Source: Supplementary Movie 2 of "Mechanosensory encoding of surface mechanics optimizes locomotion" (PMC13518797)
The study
The authors ask how Caenorhabditis elegans senses the mechanics of the surface it crawls on, and whether the gentle-touch receptor neurons and their ion channel MEC-4 take part. They compare wild-type and mec-4 mutant worms on polyacrylamide gels of different stiffness.

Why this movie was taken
It is the wild-type (N2) control on the softest gel, 0.5 kPa, to be compared with a similar movie of a mec-4 mutant. One young adult is filmed in a single panel, without food (no bacteria), on a home-built tracking platform; the methods give 25 frames per second. The worm is bright on a dark background; no fluorescent marker is described for this movie. The platform tracks the animal, so its place in the frame may not show how far it travelled on the gel (it is unsure how the stage moved here). The printed clock runs from 0.00 to 36.00 s. A white scale bar is shown but its length is not stated for this movie.

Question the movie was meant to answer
What body posture and gait does a wild-type worm show on a very soft surface?

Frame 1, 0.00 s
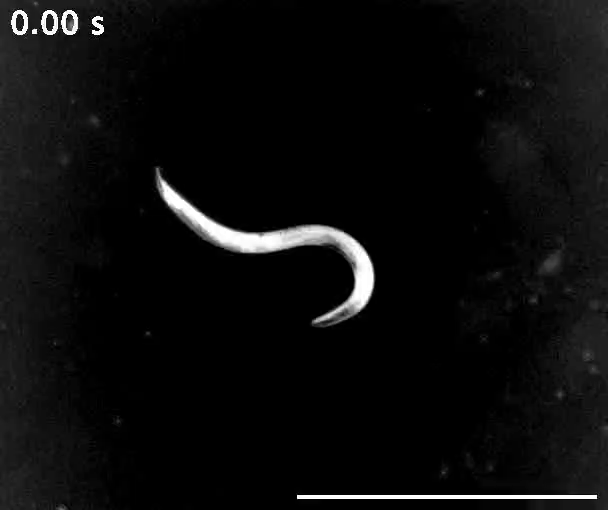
This young adult worm moves by bending its body wall: muscle shortens on the dorsal or ventral side while the opposite side relaxes, against a pressurised, elastic cuticle. From other work, cholinergic motor neurons excite the muscle, GABAergic ones relax the opposing side, and stretch feedback helps pass each bend to the next segment, so forward waves run from head to tail. Because the worm lies on its side, these dorsoventral bends appear in the plane of the gel, and it gains thrust where they push against the surface.

Six gentle-touch receptor neurons, with processes along the body beneath the cuticle, open MEC-4 channels when the skin is indented. The experiment asks whether they also report how far a surface yields; this wild-type animal on 0.5 kPa gel sets the reference.

At this moment the worm holds an S-shaped posture with opposing bends. The blunter, more translucent end, probably the head with its pharynx, is curled into a deep hook, while the midbody bends gently the other way toward the finely tapered tail. Bending is therefore strongest anteriorly. The body is smooth and unkinked, consistent with coordinated muscle activity, but one posture cannot reveal whether the worm is crawling forward, reversing, turning or pausing, nor whether the deep bend reflects the soft gel.

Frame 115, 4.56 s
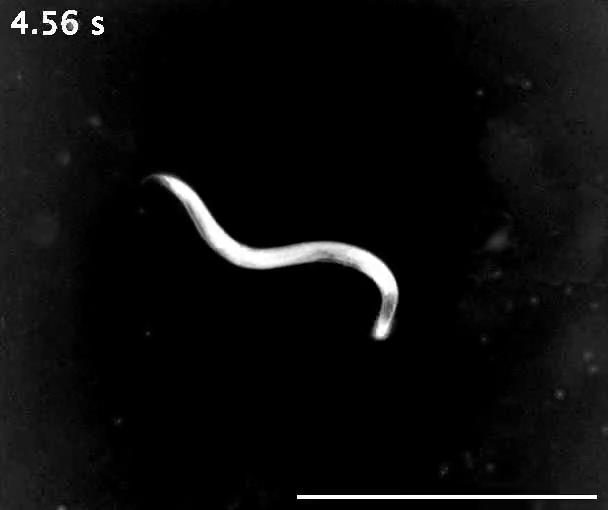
The worm is probably crawling forward, driven by bends that its motor circuit starts at the head and passes toward the tail. The deep anterior bend seen at the start reaches the midbody by about 0.8 s and the posterior body by 1.5 s, while the head swings to the other side and back. A similar posture returns at about 2.2 s and again near 4.5 s, so the animal completes about two cycles at roughly 0.45 Hz. This supports the head assignment and makes the opening hook one phase of the gait, rather than a turn.

The tracked worm stays nearly centred while faint smears, probably on the gel, drift tailward, suggesting a net advance of about a fifth of a body length. That is short for two waves, so many bends probably slip instead of gaining full thrust on the yielding surface. The curvature stays smooth and strongest anteriorly, indicating intact alternation of dorsal and ventral muscle; MEC-4's contribution cannot be judged without the mutant.

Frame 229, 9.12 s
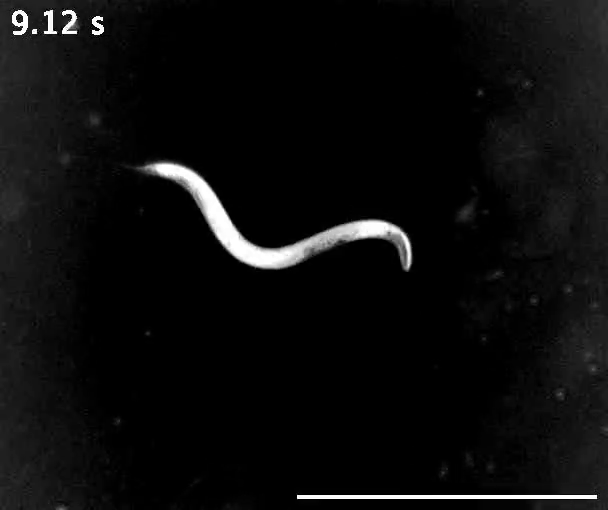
The worm keeps its forward motor programme running steadily, with each bend starting at the head and travelling to the tail, and it neither reverses nor makes a turn. The deep head hook at about 6.1 s flattens into a shallower midbody bend by 6.9 s and reaches the posterior body by 7.6 s. A matching hook returns at 8.3 s. The current posture is slightly earlier in the cycle than at 4.56 s, so the rate is just above 0.4 Hz. That slow rhythm and the S-shaped body resemble crawling; in liquid, worms typically beat in C shapes nearer 2 Hz.

The bends are repeatedly deepest in the front third and weaken posteriorly, perhaps because the head circuit drives strongly while the yielding gel gives the trailing body little grip. A smear, probably on the gel, shifts tailward by only about an eighth of a body length over nearly two cycles, strengthening the case for heavy slip, although the gel's own deformation could contribute.

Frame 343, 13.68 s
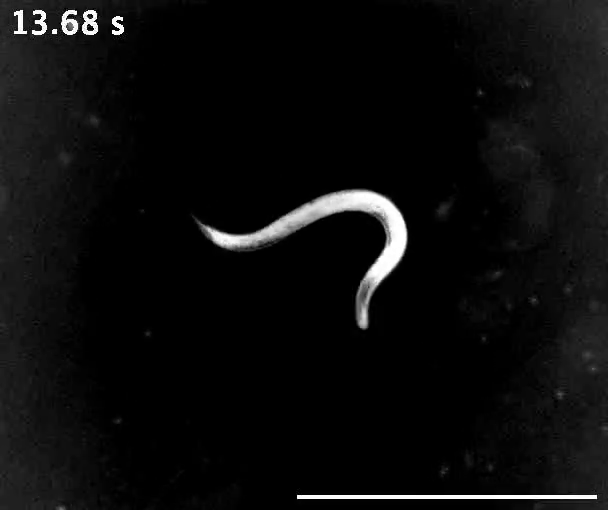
The worm keeps moving forward, but its rhythm slows and its front bends deepen, so the head circuit may be driving larger, longer strokes. The head hook at 9.1 s returns only at about 12.2 s, a cycle of roughly 3 s (0.33 Hz, down from just above 0.4 Hz). Midway, at 11.4 s, the head curls to the opposite side until its tip points back over the body. The second hook then deepens in the anterior third, and by 13.7 s the head is only starting to counterbend, a reversal already visible within 0.8 s of the first hook.

The bend behind still travels into the tail, so the motor wave has not reversed. The prolonged, one-sided bend may be steering the worm into a gradual turn, or simply show variation in amplitude, which the next cycles can distinguish.

Traction also changes within the interval. In the first cycle the bends slide far tailward and the worm gains under a tenth of a body length. From about 12.2 s the new front bend stays almost fixed on the gel while the body advances about 0.13 of its length along it, so the same animal on the same gel now grips well. The wave also passes along the body more slowly, so each segment probably has longer to load the surface.

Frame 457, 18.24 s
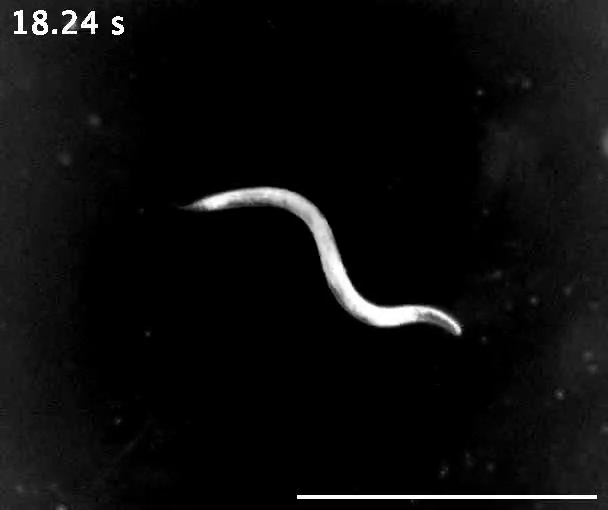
The worm continues its forward programme, but the exaggerated anterior bend does not persist. The deep bend at 13.7 s moves through the midbody by about 15 s and nears the tail by 17.4 s. Its same-side successor, in the front third at 16.7 s, spans only about 30% of the body and turns it through about 100° instead of 150°. The body now carries up to four alternating bends, shorter but locally just as sharply curved, and lies straighter overall. The large hook was therefore transient. It may have steered a modest course change, since the body now trails along a line angled toward that bend's inner side.

Matching head postures recur every 3.0 s or so (about 0.33 Hz), so the rhythm stays slow even though each bend is smaller; larger strokes alone do not explain the slowing.

Grip holds at first, then fades. Until about 15.2 s the body gains a little over a tenth of its length and the large bend slides by about the same amount. From 16.7 to 18.2 s the worm gains almost nothing while the front bend slides tailward by more than a third of a body length. Softening of contact, yielding gel or a lubricating liquid film could each cause this.

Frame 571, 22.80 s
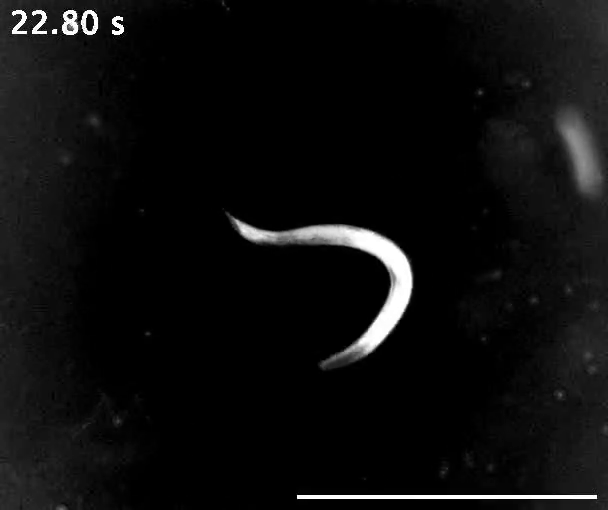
The worm's forward wave still runs head to tail, but its head circuit has interrupted the alternation of sides and deepened one bend into a possible turn. A regular cycle came first: the head hooked one way at 19.0 s, the other at 20.5 s and back by 21.3 s. Matching postures about 2.6 s apart put the rhythm near 0.38 Hz, partly recovered from 0.33 Hz.

The head began a slight counterbend at 22.1 s but curled back to the same side by 22.8 s. The front half is now a broad C, with the head pointing tailward, whereas 19.0 s was followed by a clear counterbend within 0.7 s. The opposing rear bend meanwhile passed into the tail, so the worm has not reversed.

This large bend falls on the same side as the one at 13.7 s, but two smaller bends on that side came between them, the head bends were nearly balanced over those cycles, and the equally deep curl at 11.4 s was on the other side. A recurrent steering bias is therefore possible but not shown. Sustained excitation of muscle on the bending side is a plausible cause of the present bend; the soft gel's role remains untested.

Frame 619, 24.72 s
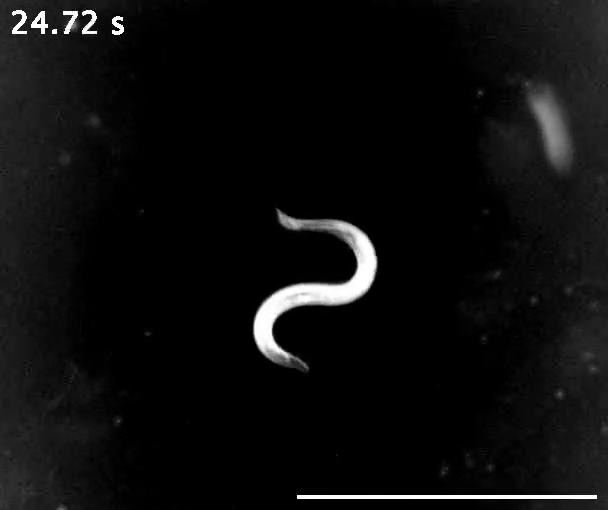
The worm takes the one-sided bend into an omega-like turn, then escapes it by restoring side-to-side alternation. Its head curls on until it points back toward the tail at 23.4 s and comes within less than a tenth of a body length of the rear body at about 23.5 s, without visible contact. The head muscle then switches sides: by 23.8 s the nose is moving away, by 24.1 s the head has swung outward, and by 24.7 s a deep opposing bend fills the front two-fifths, leaving a tight S. The motor circuit had therefore delayed alternation, not lost it. Omega turns often follow reversals, but none is seen here, so this looks like sharp steering within forward crawling; its final heading is not yet clear.

Relative to the gel landmark, the turning bend stays almost fixed while the tail advances about a quarter of a body length. The body is thus following its own track through the bend, with little slip. Grip probably varies with posture, perhaps because deep bends push harder against the gel, so heavy slip is not constant.

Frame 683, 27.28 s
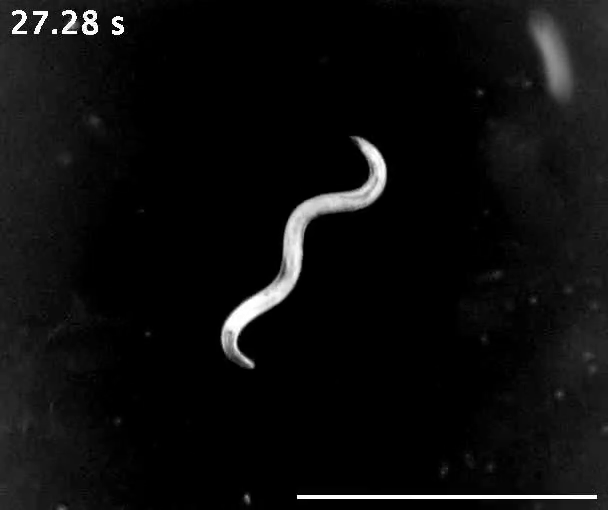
The worm leaves the turn and resumes regular forward crawling, its head circuit again alternating dorsal and ventral bends. The head swings from the post-turn hook to the opposite side by 26.4 s and is hooking back by 27.3 s. That new hook is still confined to the front quarter, an earlier phase than the deep hook at 24.7 s, so a full cycle takes about 3.1 s (0.32 Hz), slower than the 2.6 s cycle just before the turn.

New bends are shallower and shorter than the turn: the tight S, with two dominant bends, becomes four alternating bends, still travelling tailward. The front two-thirds now trails along a fairly straight new course, while the old turning bend survives only in the tail, which indicates real reorientation.

Relative to the gel landmark, the head advances about a quarter of a body length and the body as a whole about an eighth. Until about 26.4 s the old turning bend slides tailward by only about a twentieth of a body length and the newer one by about an eighth, so slip is partial: less grip than during the turn, but more thrust than in several earlier cycles. How much of this comes from posture or from the soft gel cannot be separated here.

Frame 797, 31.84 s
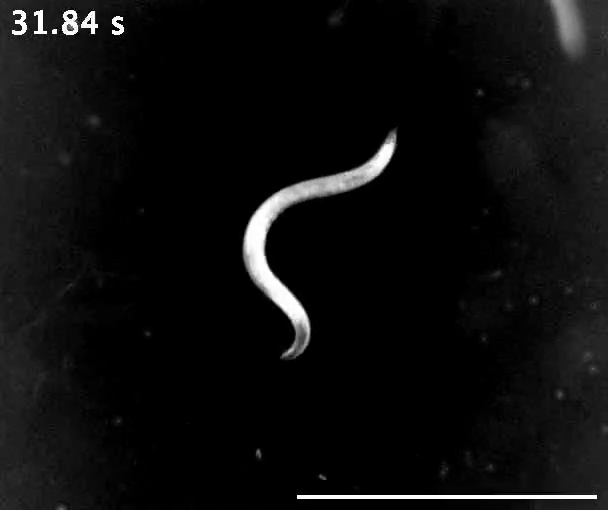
The worm keeps its forward programme running but converts very little of it into advance. A matching head hook returns about every 3.0 s (0.33 Hz), close to the pace since the turn, and each bend still travels from head to tail, so the motor pattern does not reverse. The old turning bend has straightened out of the tail by 28.8 s, completing the reorientation.

That straightening swings the tail outward rather than pulling the body forward. By 28.8 s the worm as a whole has gained only about a fiftieth of a body length, and near 28.6 s it stalls or slips very slightly backward. Over the next full cycle it gains only about 0.07 of a length, although the bends slide tailward by about a third or more. The waves are therefore slipping almost completely, probably because the gel or a liquid film offers little lateral resistance.

The second hook, at 31.0 s, is broader, though no more sharply curved at its peak, and becomes a large midbody bend in a body with fewer waves. Yet the head counterbends by 31.8 s, so a larger stroke alone neither makes a turn nor restores grip, which weakens my earlier link between deep bends and better grip.

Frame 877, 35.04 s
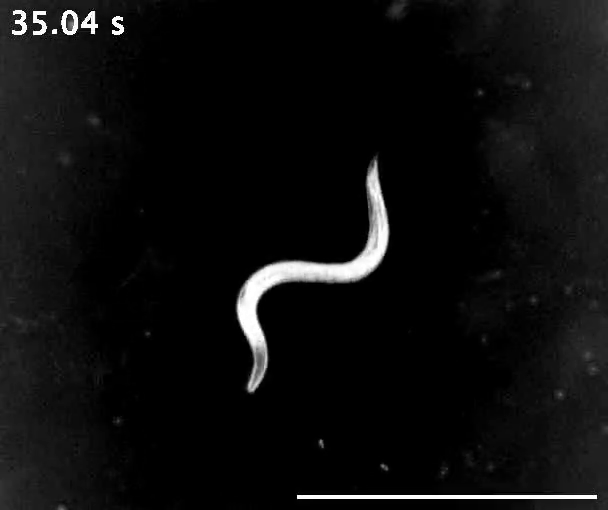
The worm regains partial traction without changing its forward programme, so the near-complete slip of the previous cycle was temporary. Its head muscle builds a deep bend by 32.3 s, which fills the front third by 33.0 s, then switches sides by 33.4 s and bends deeply the other way by 34.6 s. The head is just starting back at 35.0 s, a little short of the 31.8 s phase, so the rhythm remains slow at about 0.3 Hz. Meanwhile, the large midbody bend travels into the tail, with no reversal or sustained turn.

The body advances about a fifth of its length on the gel in almost one cycle, about three times its gain in the cycle before. Most of this comes before 33.9 s, while the landmarks hold still and the worm moves across the field; afterwards the stage re-centres it.

Slip has not gone. From 33.9 s the newest front bend slides tailward by about 0.07 of a body length and the bend behind it by about 0.12, so the front may grip slightly better, but the difference is small.

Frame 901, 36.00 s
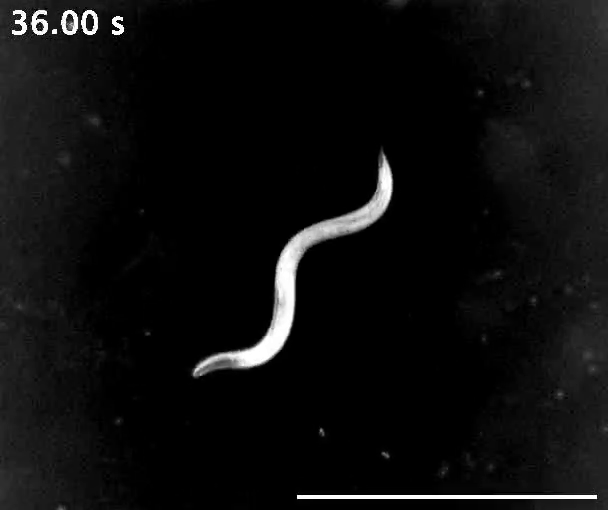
The worm ends the movie still in its forward programme, with its head circuit switching sides on schedule but its traction weakening again. Anterior muscle pulls the head into a hook by about 35.5 s, roughly 3.2 s after the same-side bend (about 0.3 Hz). That bend then spreads through the front third while the nose briefly counterbends at 35.84 s. The preceding bend moves from the anterior third to the midbody and opens from about 105° to 70°, leaving a smoother, shallower wave with no reversal or sustained turn.

Relative to the two specks, the tail hardly advances and the body as a whole gains about 0.04 of its length, while both the middle and rear bends slide tailward by about an eighth. The specks drift while many fainter spots stay fixed, so only the drifting ones are likely to be on the gel. The middle bend now slides about twice as fast as it did when it was nearer the head, so its earlier, better hold did not last.

Overall, this wild-type animal combines a slow, crawling-like rhythm with variable bend depth and intermittent slip. How much comes from gel softness or MEC-4 requires the comparisons.

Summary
Forward motion in this worm comes from dorsal and ventral body-wall muscles shortening in alternation against a pressurised cuticle. From other work, motor neurons and stretch feedback pass each bend tailward. Here bends start at the head and travel to the tail throughout, with no reversal. The rhythm is slow, about 0.44 Hz at first and 0.3 Hz by the end. Thrust varies: bends slip heavily until about 11 s, and the worm gains only 0.07 of a body length between 4.6 and 9.1 s. Front bends deepen at about 11–14 s and then grip the gel until about 15 s, before slip returns. At 22.1 s a weak counterbend fails and the front half becomes a broad C (22.80 s). The head points back toward the tail by 23.4 s, without visible contact, then alternation returns by 24.7 s. In this omega-like turn the body follows its own track with almost no slip, and leaves it on a course turned by roughly 70–100°. Waves slip almost completely from about 27.3 to 31.8 s, partly grip until about 35 s, and weaken again by 36.00 s. Corrected for stage motion using the drifting landmarks, the whole path is only about 1.3 body lengths in 36 s.

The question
This wild-type worm keeps a smooth, S-shaped crawling gait on the soft gel, with slow head-to-tail waves (0.3–0.45 Hz), bends often deepest toward the head, and intermittent slip. A published value for crawling on agar is 0.44 Hz [PMC7930337], so the rhythm is crawling-like. It does not show the roughly 2 Hz, C-shaped beating typical of swimming; the C at 22.80 s belongs to a turn. Posture is variable: a deep anterior hook at 0.00 s, a deep front bend at 13.68 s, a large midbody bend at 31.84 s and a more even wave at 36.00 s. The movie answers clearly for this individual, but only partly for wild-type worms generally. In the paper's companion movie, one mec-4 animal on the same gel repeatedly coils until its head touches or crosses its body, which this worm never does. One animal of each kind cannot attribute that difference, or any feature here, to MEC-4 or softness; stiffer gels and more animals are needed.

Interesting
First, grip switches on and off on one gel. The front bend stays within about 0.03 of a body length at 12.2–13.7 s, and the turning bend holds at 22.8–24.7 s, yet at 16.7–18.2 s and 28.8–30.4 s bends slide by more than a third of a length. Local gel deformation or a liquid film could cause this; models assume side-to-side drag is about 40 times lengthwise drag on agar but only 1.5 times in water [PMC11057871]. I am confident of variable slip and unsure of its cause. Beads embedded in the gel, with film thickness varied, would measure both.

Second, the worm makes an omega-like turn without a visible reversal. Head motor neurons may have held one side active too long. An earlier deep bend was on the same side (13.68 s), but smaller bends on that side came between and another deep curl was on the other side (11.4 s), so a steering bias is only a guess. Marking the ventral side and imaging calcium in SMD and RIV neurons across many turns would test it.

Third, the rhythm slows even when each bend turns the body less (about 17 s), while the bends become shorter and more numerous, so stroke size alone does not set it. Changing load or internal state could contribute. I am moderately sure of the slowing. Longer recordings across stiffnesses, with and without food, would test this.

